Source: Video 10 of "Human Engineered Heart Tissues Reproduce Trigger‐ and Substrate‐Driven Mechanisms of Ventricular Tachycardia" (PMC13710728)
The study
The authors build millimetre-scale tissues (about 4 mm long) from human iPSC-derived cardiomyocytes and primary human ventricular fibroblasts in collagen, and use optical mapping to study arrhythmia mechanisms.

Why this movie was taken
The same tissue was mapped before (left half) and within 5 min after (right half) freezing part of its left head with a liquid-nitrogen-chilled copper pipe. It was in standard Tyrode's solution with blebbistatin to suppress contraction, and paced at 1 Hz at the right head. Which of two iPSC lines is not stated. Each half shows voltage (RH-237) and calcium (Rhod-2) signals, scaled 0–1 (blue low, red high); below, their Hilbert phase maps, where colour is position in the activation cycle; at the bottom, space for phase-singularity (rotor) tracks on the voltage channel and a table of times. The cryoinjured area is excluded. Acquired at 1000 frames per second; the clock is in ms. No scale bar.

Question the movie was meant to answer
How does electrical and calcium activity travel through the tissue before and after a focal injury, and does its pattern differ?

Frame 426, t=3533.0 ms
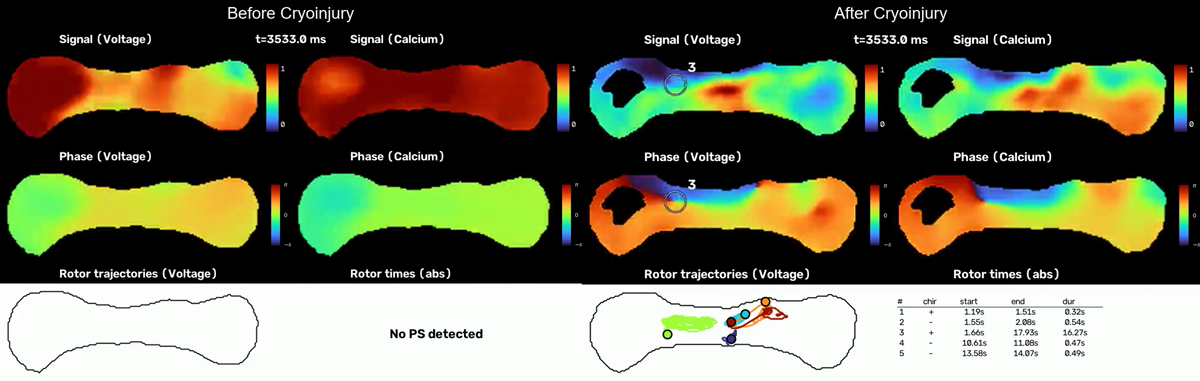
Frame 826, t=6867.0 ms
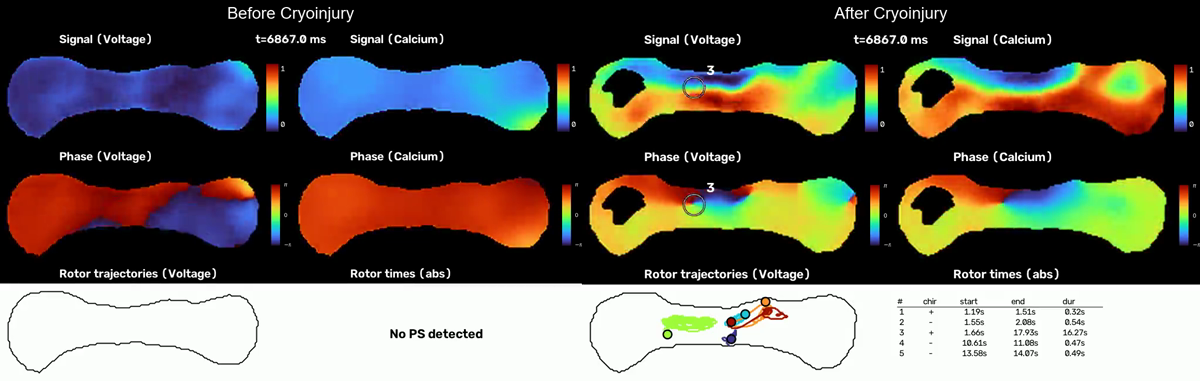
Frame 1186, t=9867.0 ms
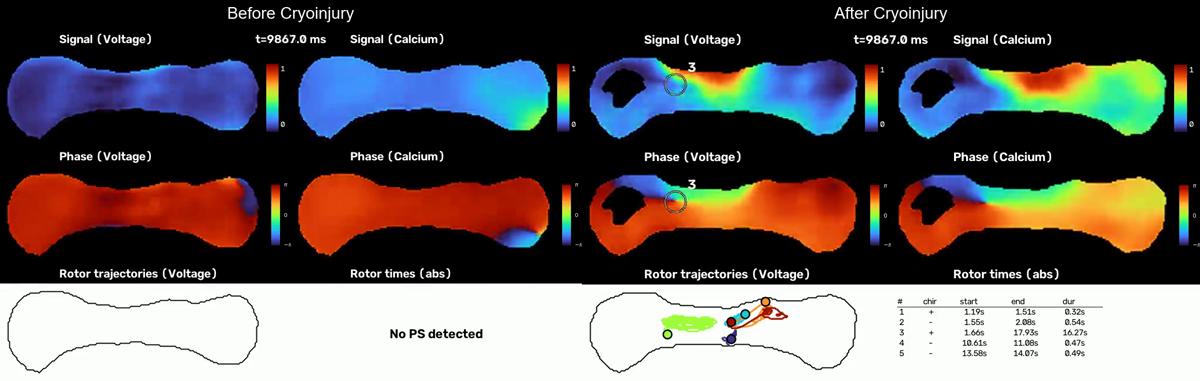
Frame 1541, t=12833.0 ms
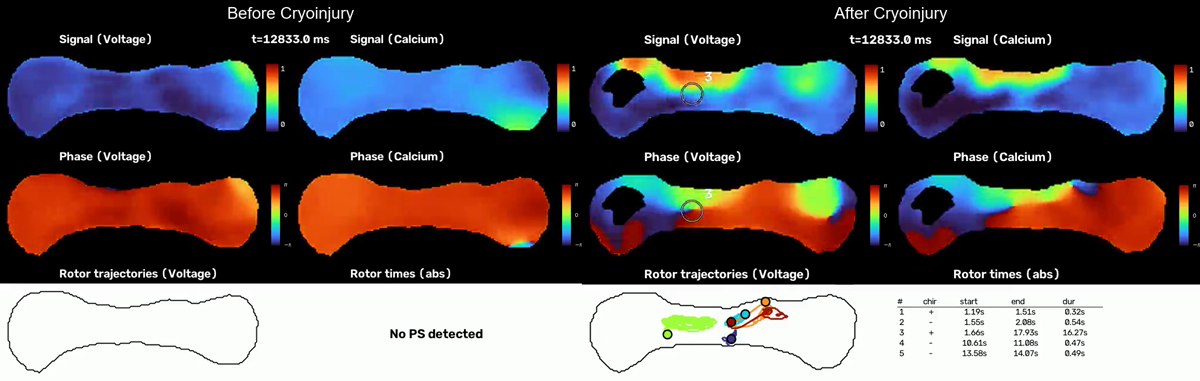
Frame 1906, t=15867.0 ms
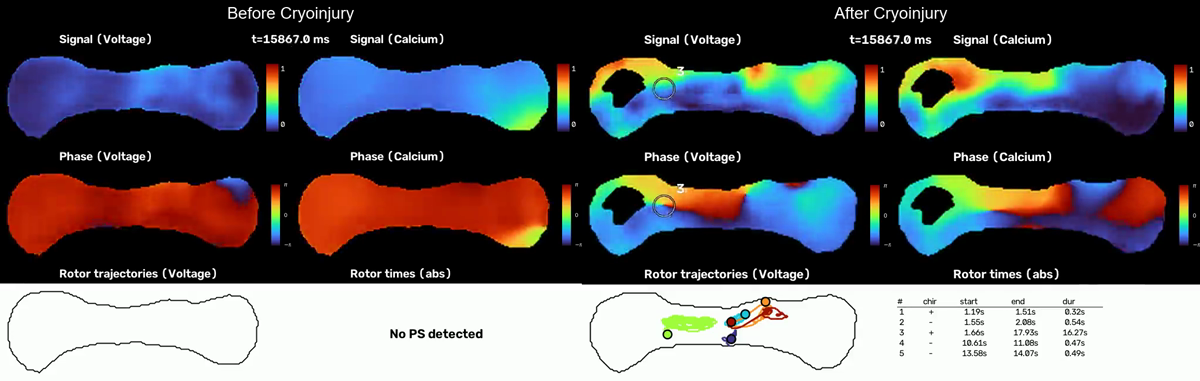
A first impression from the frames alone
The long-lived pivot lies in living shank, not at the wound. Seen: singularity 3, listed from 1.66 to 17.93 s, stays in an elongated territory in the upper shank, while excitation passes the frozen area on both sides and phase makes no net turn around it. Established: reentry needs no anatomical hole; a line of functional block can serve. Inference: the injury may supply slowed conduction, a changed load or the trigger rather than an anchor. That is not what one would expect if a scar-like obstacle simply captured the wave, and any lesion influence would act at a distance.

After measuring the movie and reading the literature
Long-lived rotor turns beside the frozen wound
In one small lab-grown human heart tissue frozen at one end, the wave that circled for 16 seconds turned about half a millimetre away in tissue left outside the injury mask and showed no net turn around the wound itself, although a strip of blocked or very slow tissue may join the wound to the turning point.

What could not be tested comes first. There are no raw amplitudes, no sham freeze, no cut and no view of Figure 8, so whether the pivot tissue is healthy and what holds the wave there remain inference.

After the left head of this tissue was frozen, a wave circled for 23 laps with a 703 ms period. The paper reads its long rotors as anchored at the injured border. The first reader proposed that here the pivot sits in living shank and the wound is not its anchor.

The observation holds. Net phase winding on rings around the lesion was zero in 486 of 486 frames, in voltage and in calcium, while the same test finds winding in both sister tissues. A singularity lay in the shank in 489 of 489 frames, typically 0.5 mm and never less than about 0.24 mm from the mask. Both sides of the wound are activated every lap.

The interpretation holds only in part, because the gap that would refute it may exist. Between wound and pivot, voltage signals look like a blend of the two sides, not one travelling wave. Simulating block and slow conduction through the paper's blur, I find that this preference matches block; farther right, where the wave returns across the shank, the data match conduction. But amplitude next to the wound is higher than simulated block, and calcium there changes gradually without loss, which favours conduction. So the strip may be block, very slow conduction, or unmasked injury: the mask removes only pixels both dim and noisy and rescales the rest. If it is block, wound and line act as one obstacle; a loop around both winds once in 470 to 485 of 486 frames. I rate that likeliest, but below even odds.

Zero lesion winding is seen in one of three tissues. In S8b the pivot lies near the lesion corner, and the lesion winds in 48 of 492 frames. In S8c the pivot is about 116 px away beyond slowly conducting tissue, but the lesion winds in 111 of 492. No claim is made for the other seven injured tissues.

One point of method stands apart from the mechanism. The paper's detector searches only unmasked tissue, so a wave truly circling the wound would leave no singularity there. Track closeness to the border cannot show anchoring; winding around the hole can, provided the tissue at its edge conducts. That principle is already published. What is added is one measured case, which the paper plots but, in the text I read, does not test.

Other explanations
A. Free functional pivot in viable shank, lesion only slowing conduction or triggering (first reader's reading), about 25%. For: no lesion winding in 486/486; singularity never within 16 px of the mask; calcium near the lesion looks conducted; in S8c the pivot is 116 px away and, 40-88 px from its lesion, the wave crosses as one shifted wave (shift R2 0.65-0.77 v blend 0.03-0.32). Against: block-like strip in voltage; S8c's lesion does wind in 111/492 frames.
B. Partly injured but unmasked border hosts the pivot, about 15%. For: masking needs BOTH amplitude <20% and SNR <50% of healthy tissue, and every other pixel is rescaled 0-1, so "living, healthy shank" is not shown. Untestable without raw amplitudes. It could also be the cause of the strip.
C. Built-in poor side-to-side coupling of the shank, about 10%. For: steep transverse lag continues to x=145 and fills S8c's shank. Against: the return wave crosses at x=125-145. Untested: pre-injury pacing ran lengthwise.
D. Plain anatomical reentry around the wound alone, about 3%: 0 of 486 frames wind, unless the tissue on its right is blocked (then this becomes the best explanation).
E. Display or detector artefact, about 2%: two channels agree; the ring test works in both sisters. But the paper's search excludes the hole, so a wave truly circling the wound leaves no in-mask singularity: pivot position alone cannot test anchoring.

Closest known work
Nearest: PMC13705599 (opened, passages). Functional block and anatomical boundaries form phase defects that make ordinary singularity detection miss or invent rotations; the remedy is the index around the whole defect. Same logic as my lesion-plus-line loop; its data are simulations, rat VF and a clinical atrial map.
PMC12575307 (opened, passages): boundaries are critical (index +/-1) or non-critical (index 0, parallel activation on both sides). My lesion taken alone reads 0. Simulated scar VT, no functional block.
PMC6319787 (opened, passages): simulated distant rotors are drawn to fibrotic scars, not to necrotic ones. Much larger scale, no experiment on freezing.
PMC10604593 (opened, passages): review of pinning and unpinning at obstacles in cardiac cultures.
PMC13710728 (source, opened): same tracks, border-anchoring reading.
PMC11607002 (search abstract only): functional block in clinical atrial tachycardia.
Left as new: only the measurement, in one acutely frozen human engineered tissue, that the lesion alone carries no winding while lesion plus adjacent shank does.

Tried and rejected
1. Anatomical reentry around the wound alone: 0/486. 2. Insensitive ring test: it finds lesion winding in S8b and S8c. 3. Overlay circles biasing phase: masked and refilled; the circle-free calcium panel agrees. 4. A strip joining lesion and pivot in every tissue: not upheld; S8b's pivot lies almost at the lesion corner, S8c is block-like only to about 16-28 px, then conducts. 5. Strip width and amplitude as proof of block: dropped after simulation, because conduction over 10 px gives similar values and pixels are rescaled. 6. Right-head and upper-right-neck cycle counts (27-29 v 23): not interpreted, coherence is low. 7. Remote slowing: before injury about 16 ms from x=240 to x=80, afterwards 124 ms over 60 px of lower shank; wave direction and rate differ and sampling is 33 ms, so no ratio is claimed.

